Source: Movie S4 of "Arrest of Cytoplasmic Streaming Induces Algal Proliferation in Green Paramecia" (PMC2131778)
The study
The ciliate Paramecium bursaria carries several hundred symbiotic green algae in its cytoplasm and is known for cytoplasmic streaming (flow of granules and algae inside the cell). The authors film streaming at different stages of the host cell cycle, count the algae per cell, and test what pressure and the microtubule drug nocodazole do.

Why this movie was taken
It is part of the description of the cell contents around the division plane. Living, alga-bearing P. bursaria are filmed by video-microscopy in transmitted light; which of the two green stocks (BWK-4 or KN-21) is not stated. No drug or pressure treatment is mentioned. There is no fluorescent marker: the green colour is that of the algae. Single panel, two clips in sequence: an interphase cell until about 15 s of playback, then a dividing cell, whose constricted area is the division plane. Real frame interval, playback speed and scale are not given; many frames are repeats (1604 frames).

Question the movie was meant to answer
How do the cell contents move, and how are the algae distributed, in an interphase cell and in a dividing cell, particularly near the division plane?

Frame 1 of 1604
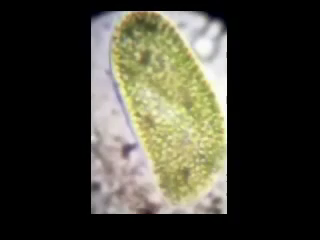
This is a single *Paramecium bursaria* cell, a ciliate that houses several hundred green algae. From other work, each alga sits in its own host-derived perialgal vacuole and supplies photosynthetic sugar, while the host supplies nitrogen compounds, carbon dioxide and protection. Beneath the ciliated pellicle lies a stiff cortex carrying basal bodies, microtubules and trichocysts. The more fluid endoplasm inside circulates, carrying food vacuoles, granules and those algae not held near the cortex. The study asks how this flow and the algal population change over the host cell cycle, and whether the flow depends on microtubules. This movie compares an interphase cell with a dividing one, in which the two daughters must share the algae across a narrowing waist.

The cell is in interphase: its outline is elongated and smooth, with no furrow at mid-length. Algae pack the cytoplasm from pole to pole and are densest green along the flanks and toward one end. An oblique central zone is paler, probably because the macronucleus or the oral apparatus displaces algae there. The few dark brownish bodies are probably food vacuoles or residual digestive material, useful tracers for the flow. One frame cannot show whether the endoplasm is streaming; displacement of these bodies and algae relative to the cortex will.

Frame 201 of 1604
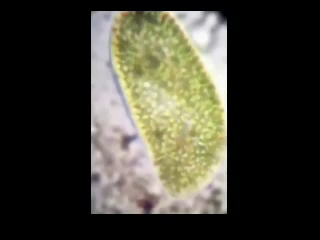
The endoplasm is streaming as one rotational circuit inside a stationary cortex. A dark body, probably a food vacuole, crosses the tapered pole, turns and travels up the near flank, the one facing the debris, covering about a quarter of a cell length. A second climbs the same flank well past mid-cell, while a third descends on the opposite side. Opposite directions on the two sides exclude drift of the whole cell; the few per cent of a cell length that the cell shifts is shared by the debris, so the field moved.

The pale oblique zone stays near mid-cell as vacuoles pass around it, which supports a relatively fixed structure there, macronucleus or oral apparatus. A body in the broad half moves less than half as far, so cargo slows where the circuit turns at that end.

Not all algae join the flow. The descending vacuole runs well inside the far flank, and the band of algae between it and the pellicle keeps its pattern. In *P. bursaria* most symbiotic algae are attached beneath the cortex and do not flow with the stream (PMC9151773).

Motors pulling cargo along microtubules probably drag the fluid and loose algae, but this untreated cell cannot test that. Such circulation would mix vacuoles and unattached algae through the interphase cell.

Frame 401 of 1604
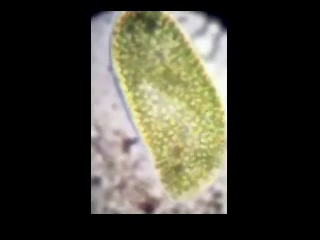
Streaming continues in the same direction, and the vacuole that rounded the tapered pole earlier can now be followed further: it climbs the near flank close to the cortex, by about another third of a cell length, passes the pale zone and loses contrast. On the return side, two brownish bodies lie near the tapered pole; one keeps descending and shifts toward the near flank, while the other slows and nearly stalls.

In the broad half, two bodies that began side by side part company. The brown one advances slowly along the near flank and fades, while the darker one crosses obliquely inward above the pale zone and blurs. The crossing is the broad-end turn of the circuit, since it leads from the near flank toward the return path; together, the tracks of the vacuoles outline a closed loop around the pale zone. Cargo crosses here at only about a third of the speed of the vacuole on the near flank.

This shear would mix vacuoles and any unattached algae, and the blurring suggests the loop also runs through depth, out of the focal plane, rather than the bodies being digested. The pale zone, the rim pattern and the algae along the far flank stay in place, so moving endoplasm slides past a stationary cortex and the algae held beneath it.

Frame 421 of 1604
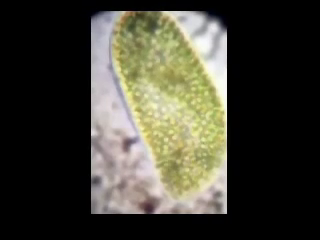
The endoplasm moves only a little over this short interval, with no reversal or arrest of the flow. The clearest movement is at the tapered pole, where the lower dark body, probably a food vacuole, edges toward the near flank and upward, as expected of cargo rounding the turn. Dark material along the near flank of the broad half also shifts slightly, while individual algae are too alike to follow reliably.

Other contents hold their place. The blurred ochre patch beside the pale zone is the vacuole that crossed slowly inward from the broad half, so its apparent rest here is slow flow at the broad-end turn, too slow to show over so few frames. Two small greyish clearings, one in each half, also barely move. They may be the contractile vacuoles, which in *P. bursaria* are anchored to the cortex at fixed pores, but no filling or emptying is visible to confirm this. Streaming thus carries loose cargo past contents that are probably held in place.

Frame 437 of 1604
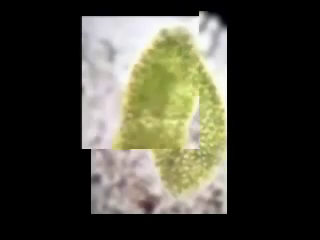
The interphase cell does not divide or change shape here. The second clip, of a dividing cell, is being wiped across it, so the two overlapping outlines are separate recordings and not daughters. The uncovered flank and tapered pole of the interphase cell show no clear new movement, so its streaming record effectively ends with the flow seen earlier.

The new cell shows one tapered half so far. One flank bends inward below its widest part, which may be the approach to the division furrow, but the waist itself is not yet exposed. A row of ochre bodies lines the opposite flank just beneath the pellicle, probably peripheral algae held near the cortex. The smooth green interior should not be read as fused or missing algae, because compression blurs the incoming clip. Whether the endoplasm of this cell streams or is still cannot be judged until its own contents can be followed over time.

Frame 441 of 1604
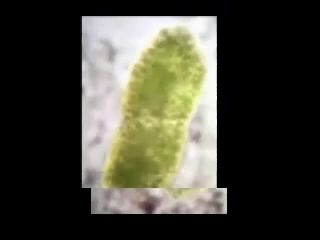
The dividing cell is still one continuous cytoplasm, with its cortex only slightly drawn in at mid-length. Both flanks now show a shallow waist between two halves of similar width, supporting my earlier reading of the inward bend as the approach to the furrow. Fission is therefore probably at a fairly early stage of constriction. In *Paramecium* generally, the furrow is transverse and cortical, while the macronucleus elongates and divides and the basal bodies multiply to supply two daughter cortices.

Green contents fill both prospective daughters and reach the waist, so neither half lacks algae. A paler patch lies at the division plane and could mean fewer algae there, but the straight band beside it coincides with a compression edge. Denser green deep in the second half may be crowded algae.

The change here is the wipe exposing more of the cell, not furrow progress. Its contents hold position, but this interval is too short to say that streaming has stopped.

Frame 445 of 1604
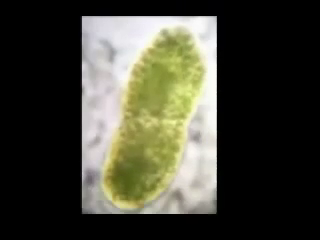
The whole dividing cell is now exposed, and its furrow lies close to mid-length, as expected of a ciliate cutting itself transversely into two daughters of similar size. The waist is still about nine-tenths as wide as the broader parts, so a wide cytoplasmic bridge joins the halves and, by geometry alone, algae could still pass between them. This supports an early stage of constriction.

Algae fill both prospective daughters, including the newly revealed rounded pole. The darkest green lies deep in that half, where algae may be crowded or the cell thicker; counting would be needed to call the sharing unequal. The paler patch at the division plane persists now that the wipe has passed, but a compression edge still crosses it, so local thinning of algae remains unproven.

Neither furrow nor contents move detectably over this very short interval. This frame is the baseline for testing whether streaming continues in this cell.

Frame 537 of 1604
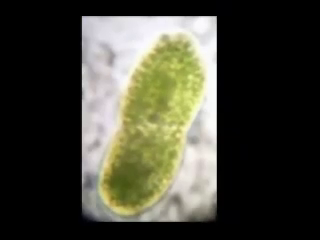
The dividing cell shows no rotational streaming: its contents keep their places relative to the cortex. The dark green mass in the rounded half, the row of ochre bodies under the opposite flank and the pale zone at the waist move together with the pellicle. Most of the small back-and-forth shift is shared by the nearby debris, so the field or medium moved; the cell itself slips only about one per cent of its length toward its rounded pole. No body circles a pole, and the two flanks show none of the opposed traffic seen in interphase. A greyish body just beside the division plane stays within about its own width; it could be a food vacuole or a contractile vacuole.

The endoplasm has probably stopped or slowed greatly, perhaps as microtubules reorganise for division, though unknown playback speeds prevent a direct comparison of rates. Without flow, algae would tend to stay in the half they occupy. The furrow has not visibly deepened. The pale zone at the division plane travels with the cell, so I now think it is probably cellular rather than a compression edge, but it does not prove that algae are fewer there.

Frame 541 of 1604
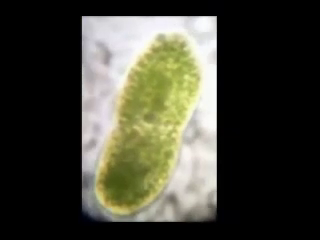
The dividing cell keeps its contents fixed relative to its cortex over this short interval, so there is still no sign of streaming. The dark green mass, the subcortical ochre bodies, the pale zone at the waist and the greyish body beside it all move sideways together with both flanks, and none changes place relative to its neighbours. Nearby debris shifts in the same direction by the same amount, about two per cent of a cell length, so the displacement is the field or the medium moving, not ciliary swimming.

The greyish body looks slightly more distinct, but one small change is not a filling cycle, so a food vacuole and a contractile vacuole both remain possible. The furrow does not deepen, and the wide bridge between the prospective daughters stays open. The interval is too brief to exclude slow flow.

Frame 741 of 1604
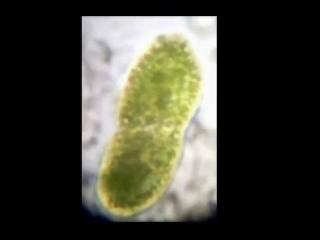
The dividing cell still shows no rotational streaming, and this longer interval makes the arrest, or at least a strong slowing, more convincing. The dark green mass stays in its half beside the same subcortical ochre bodies, and nothing rounds a pole or crosses the waist. The green texture deeper in both halves does rearrange locally, and an ochre patch becomes visible beside the dark mass; small jostling or movement through focus would explain this without a circuit. The cell as a whole slips about two per cent of its length toward its rounded pole past the debris, carrying these contents with it.

The greyish body beside the division plane fades into smaller patches. It may have gone out of focus, dispersed or emptied as a contractile vacuole; without a refilling, none of these is established.

The pale band across the waist persists, which strengthens its reading as a cellular zone probably poorer in algae. One flank's notch looks a little sharper, but the waist narrows too little to measure furrow progress. The cytoplasmic bridge remains wide, so a closed furrow is not what keeps the algae apart; lack of flow would, and so would attachment beneath the cortex, where most symbiotic algae of this species sit (PMC9151773).

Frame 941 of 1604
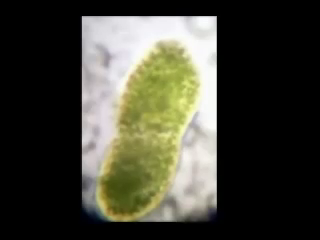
The dividing cell still shows no streaming circuit. A small pale streak within the dark green mass stays in essentially the same place relative to the mass and the nearby cortex, so it works as an internal marker: even the deep contents of that half are not being carried away. The cell edges toward its rounded pole, but nearby debris moves partly the same way, so at least some of this is drift of the field.

In the tapered half, two diffuse darker patches hold their places for a while and then fade where they are. Loss of focus or small local dispersal fits this better than transport around a circuit. The ochre patch beside the dark mass also vanishes early without a traceable path.

The greyish body does not reappear, so there is still no contractile-vacuole cycle. The pale band stays at the furrow, and the waist does not measurably narrow. The arrest therefore persists while a wide cytoplasmic bridge remains, probably because the force or tracks driving the flow have changed, though this clip cannot identify which.

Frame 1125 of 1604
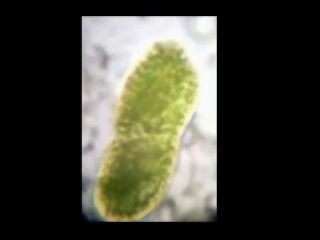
The dividing cell still has no rotational streaming, but its endoplasm is not rigid: contents change locally within the rounded half. Of two dark clumps near that half's flank, the outer one fades while the inner one keeps its place to within a few per cent of the cell's length, and a paler granular patch expands beside it. Algae may be jostling or turning through the focal plane, but nothing rounds the pole or crosses the waist. A brownish body just on the rounded-half side of the division plane appears, stays there and fades, so it probably passed through focus. The pale streak I used as an internal marker also disappears early, so it no longer supports arrest. Late in the interval the cell jerks toward its tapered pole and partly back, but the debris jerks with it, so the field moved.

The pale band becomes a more continuous, slightly curved line across the waist. This looks more like the furrow's groove in the near cortex coming into focus than a deep zone poorer in algae, which I favoured earlier; either remains possible. It is not evidence of a completed partition. The waist does not measurably narrow, so constriction is slow on this clip's timescale or paused.

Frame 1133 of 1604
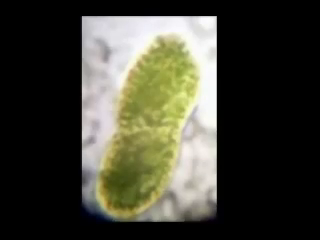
The dividing cell is displaced as a unit over this short interval, with no sign that streaming has resumed. The tapered pole, the line across the waist, the paler granular patch in the rounded half and both flanks all move by about the same amount toward the tapered end. They do so in two quick steps, about six per cent of a cell length in all. Nearby debris takes the same steps by a similar distance, so this is the field or medium moving, not swimming or internal flow.

The rounded pole is now fully in view, and its ochre layer follows the pellicle around the end without any body travelling along it. This fits contents held at the cortex. I called them algae, but trichocysts are also possible, and the ochre tint may be partly an optical edge effect.

The furrow does not deepen. The dark green mass stays in its half, so nothing here suggests algae crossing the open bridge.

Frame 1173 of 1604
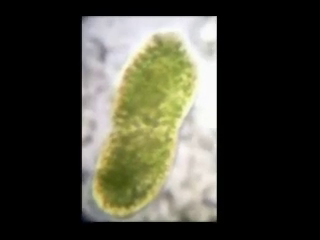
The dividing cell still shows no rotational streaming; its endoplasm only shifts locally. In the rounded half, the dark green mass keeps its place beside the subcortical ochre layer, while the paler granular patch next to it loses its compact shape and breaks into scattered spots. Algae probably jostle there or pass through the focal plane, since nothing travels around the pole or along a flank. The pale region beside the waist in the tapered half stays put, and no body crosses the division plane.

The line across the waist becomes more broken and granular, while the waist keeps its width. A partition being built should not fragment like this; a change of focus on the furrow groove or on granular contents explains it better, so the line remains poor evidence for local loss of algae. The cell also shifts slightly as a whole, with no resumed flow inside. Constriction still makes no measurable progress.

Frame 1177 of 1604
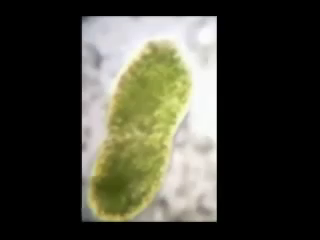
The dividing cell is carried as a unit toward its rounded pole, with no sign that streaming has resumed. Both poles, the notches of the furrow, the granular line across the waist and the pale region beside it in the tapered half all shift by about the same amount. Nearby debris moves the same way by a similar distance, so the field or medium moved; ciliary swimming is not needed to explain it.

The dark green mass keeps its place in the rounded half. It seems to reach the flank and interrupt the subcortical ochre layer, but the dark patch of debris lies against the pellicle exactly there, and the straight, blocky margin is a compression error. The interruption is therefore probably debris shading the rim, not algae pushing into the cortex.

Nothing rounds a pole or crosses the division plane, and the waist keeps its width. The interval is too short to exclude slow flow, but a sudden displacement that leaves the contents in register fits endoplasm that is not circulating, with each half keeping its own algae for now.

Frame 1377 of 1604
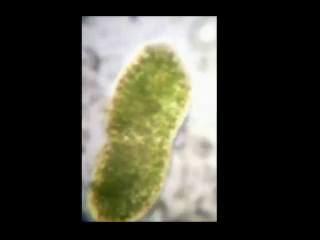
The dividing cell still has no streaming circuit, but its endoplasm rearranges slowly and locally within each half. In the rounded half, the dark green mass keeps its place by the flank while its inner edge becomes more diffuse and reaches further across the cell. Algae jostling or spreading a short distance would explain this, as would a small change of focus.

In the tapered half, an ochre patch gradually appears near the centre and then holds its place, while a darker green patch emerges nearer the waist. Neither has a traceable path from elsewhere, so both probably rose into focus.

The break in the subcortical ochre layer beside the dark mass persists and stays beside the same patch of outside debris. The cell barely moves relative to that debris here, so this still fits shading of the rim better than dense contents pressing into the cortex.

The pale granules across the waist sharpen but do not cross it, and the furrow does not measurably deepen. The cell shifts a little toward its rounded pole, largely with the debris; any creep of its own is no more than one or two per cent of its length.

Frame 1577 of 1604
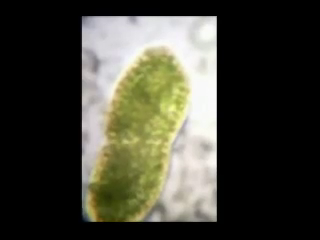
The dividing cell still shows no streaming circuit near the end of its record, and its furrow has not measurably deepened. The dark green mass stays in the rounded half beside the same break in the subcortical layer. Its inner margin only wavers, and the paler granules facing it shift a little. Algae are probably jostling locally or moving through focus, as nothing rounds a pole or crosses the waist.

In the tapered half, the darker patch near the waist breaks up and fades, while the ochre patch weakens and briefly returns, so neither is a reliable fixed marker. A pale spot near the flank becomes more compact; it could be a vacuole, but shows no filling cycle.

The bright granules remain aligned with the two notches, and the small shift of the cell is mostly shared by the debris. Endoplasm at rest would also stay aligned, but the granules hold their pattern better than the deeper contents of either half, which mildly favours cortex at the furrow. Green contents still reach both sides of the open bridge. Lack of flow, and the cortical attachment known for most of these algae, would both limit exchange between the prospective daughters, but neither equal sharing nor the cause of arrest is shown.

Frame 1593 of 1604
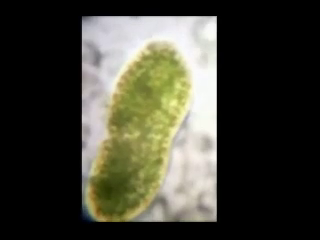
The dividing cell is carried bodily toward its tapered pole, while its contents remain in register and still show no streaming circuit. The tapered end, both notches, the granules across the waist and the dark green mass advance by similar amounts, gradually rather than in one jump. Nearby debris moves the same way by the same distance, so the field or medium moves and the cell contributes no measurable swimming.

The break in the subcortical ochre layer moves along with the dark mass, but so does the outside debris beside it, so the movement does not show that the break belongs to the cell. The mass softens slightly at its inner edge, but no body rounds the rounded pole, now back in view, or crosses the waist.

The furrow does not measurably deepen. The cell thus stays at an early stage of constriction, with green contents in both prospective daughters and little sign of exchange across a still-open bridge.

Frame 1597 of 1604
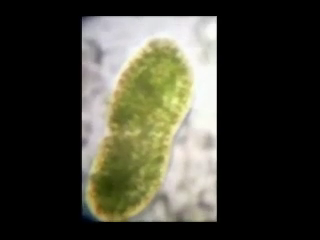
The dividing cell continues its short displacement toward the tapered pole, and its endoplasm still shows no streaming circuit. In the tapered half, a dark green patch, the pale streak beside it, the compact pale spot near the opposite flank and the subcortical ochre row all advance with the pellicle and keep nearly the same spacing. The granules across the waist and the dark green mass in the rounded half do the same. Circulating endoplasm would be expected to shift these contents past the cortex, so the whole cell is being carried. Nearby debris moves the same way by the same small distance, so drift of the field or medium is enough to explain it, without ciliary beating.

Slight softening of the dark patch's lower edge is too small to count as flow, and the pale spot shows no filling or emptying. The furrow does not deepen. This interval is too short to exclude slow flow, but it agrees with the longer record of arrested or strongly slowed streaming across a still-open bridge.

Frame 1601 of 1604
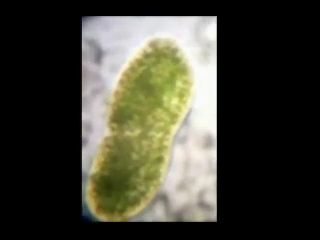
The dividing cell does not visibly change as its record ends. Its short displacement toward the tapered pole has all but stopped, and its endoplasm still shows no streaming circuit. The darker green patch and pale streak in the tapered half, the granules across the waist and the dark green mass in the rounded half keep their places relative to the pellicle. The furrow is no deeper, so fission is not completed in this clip.

I have called this an arrest, but this cell was never seen streaming. The movie shows only that one interphase cell circulates its contents and another, dividing cell does not. A link to division fits that contrast, with reorganised cortical microtubules a possible cause, but neither the onset of the stop nor its mechanism is visible. With algae on both sides of an open bridge, each prospective daughter would keep roughly the algae already in its half. Lack of flow would act on unattached algae; for the rest, attachment beneath the cortex is itself thought to secure even sharing, since a mutant whose algae stay unattached in clusters passes them on unequally (PMC9151773).

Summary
*Paramecium bursaria* carries food vacuoles and unattached algae in endoplasm that can circulate beneath a stiffer cortex. In the interphase cell (frames 1 to about 436, roughly the first 15 s of playback), probable food vacuoles trace one closed loop around a fixed oblique pale zone: up one flank, across the broad end, down inside the other flank and around the tapered pole. One covered more than half a cell length by frame 401, while cargo at the broad-end turn moved about a third as fast. A band of algae along the far flank stayed in place, as expected of algae attached beneath the cortex, the usual state of most symbionts here (PMC9151773). Motors on microtubules may drive the flow. That is not tested here, but the cell in the study's nocodazole movie (Movie S2) shows almost no internal movement.

A second cell, already shallowly furrowed, replaces it from frame 437 and is fully exposed by 445. Through frame 1601 (about 54 s if playback is even) its contents showed no circuit, only local rearrangement or focus changes. Most whole-cell shifts were shared by the debris; the cell itself slipped about 4 to 5% of its length toward its rounded pole, mainly before frame 940. The waist stayed about nine-tenths as wide as the halves, so the bridge remained open and the furrow did not measurably deepen. The stop itself was not seen.

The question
Partly. The interphase cell streams rotationally (frames 1 to 421), with algae throughout the cell, some moving and many held. The dividing cell shows no such streaming from 445 to 1601: circulating displacement, averaged over long stretches, is a small fraction of the interphase value per frame, and nothing rounds a pole or visibly crosses the division plane. Slow flow, or flow out of focus, is not excluded. Movie S1 of the same study shows the same contrast between an interphase and a dividing cell, so it is not peculiar to this pair.

Green contents fill both halves and reach the furrow on each side (frames 445, 941, 1601). A paler band at the waist is less green than the contents either side throughout the clip. Fewer algae would explain it, but so could a thinner cell or the surface groove, so neither local loss of algae nor equal sharing is shown. With one cell per stage and unknown playback speeds, this movie cannot establish when or why streaming stops.

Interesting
1. In interphase, vacuoles circulate past algae that keep their places (1 to 421). Attachment beneath the cortex, rather than lack of flow alone, may keep most algae in their half at division; a mutant with unattached algae shares them unequally (PMC9151773). The static band is well supported, its role in sharing is a guess here. Tracking single algae by chlorophyll fluorescence through division, with and without attachment, would test it.

2. The dividing cell keeps a dark green mass in its rounded half (445 to 1601). Algae may be crowded there, making the sharing uneven; a thicker region, or shading near the field's dark corner, are alternatives. The break in the ochre row beside it is probably outside debris shading the rim, because it slid along the pellicle as the cell slipped past that debris (445 to 941). Confocal stacks of chlorophyll fluorescence would count algae per half.

3. Pale granules line up between the two notches and hold their pattern better than the deeper contents (clearest from 1377). They may belong to the cortex at the furrow. Confidence is low to moderate, since resting endoplasm would also stay put. Focus series with tubulin or centrin staining of the fission zone would test this.

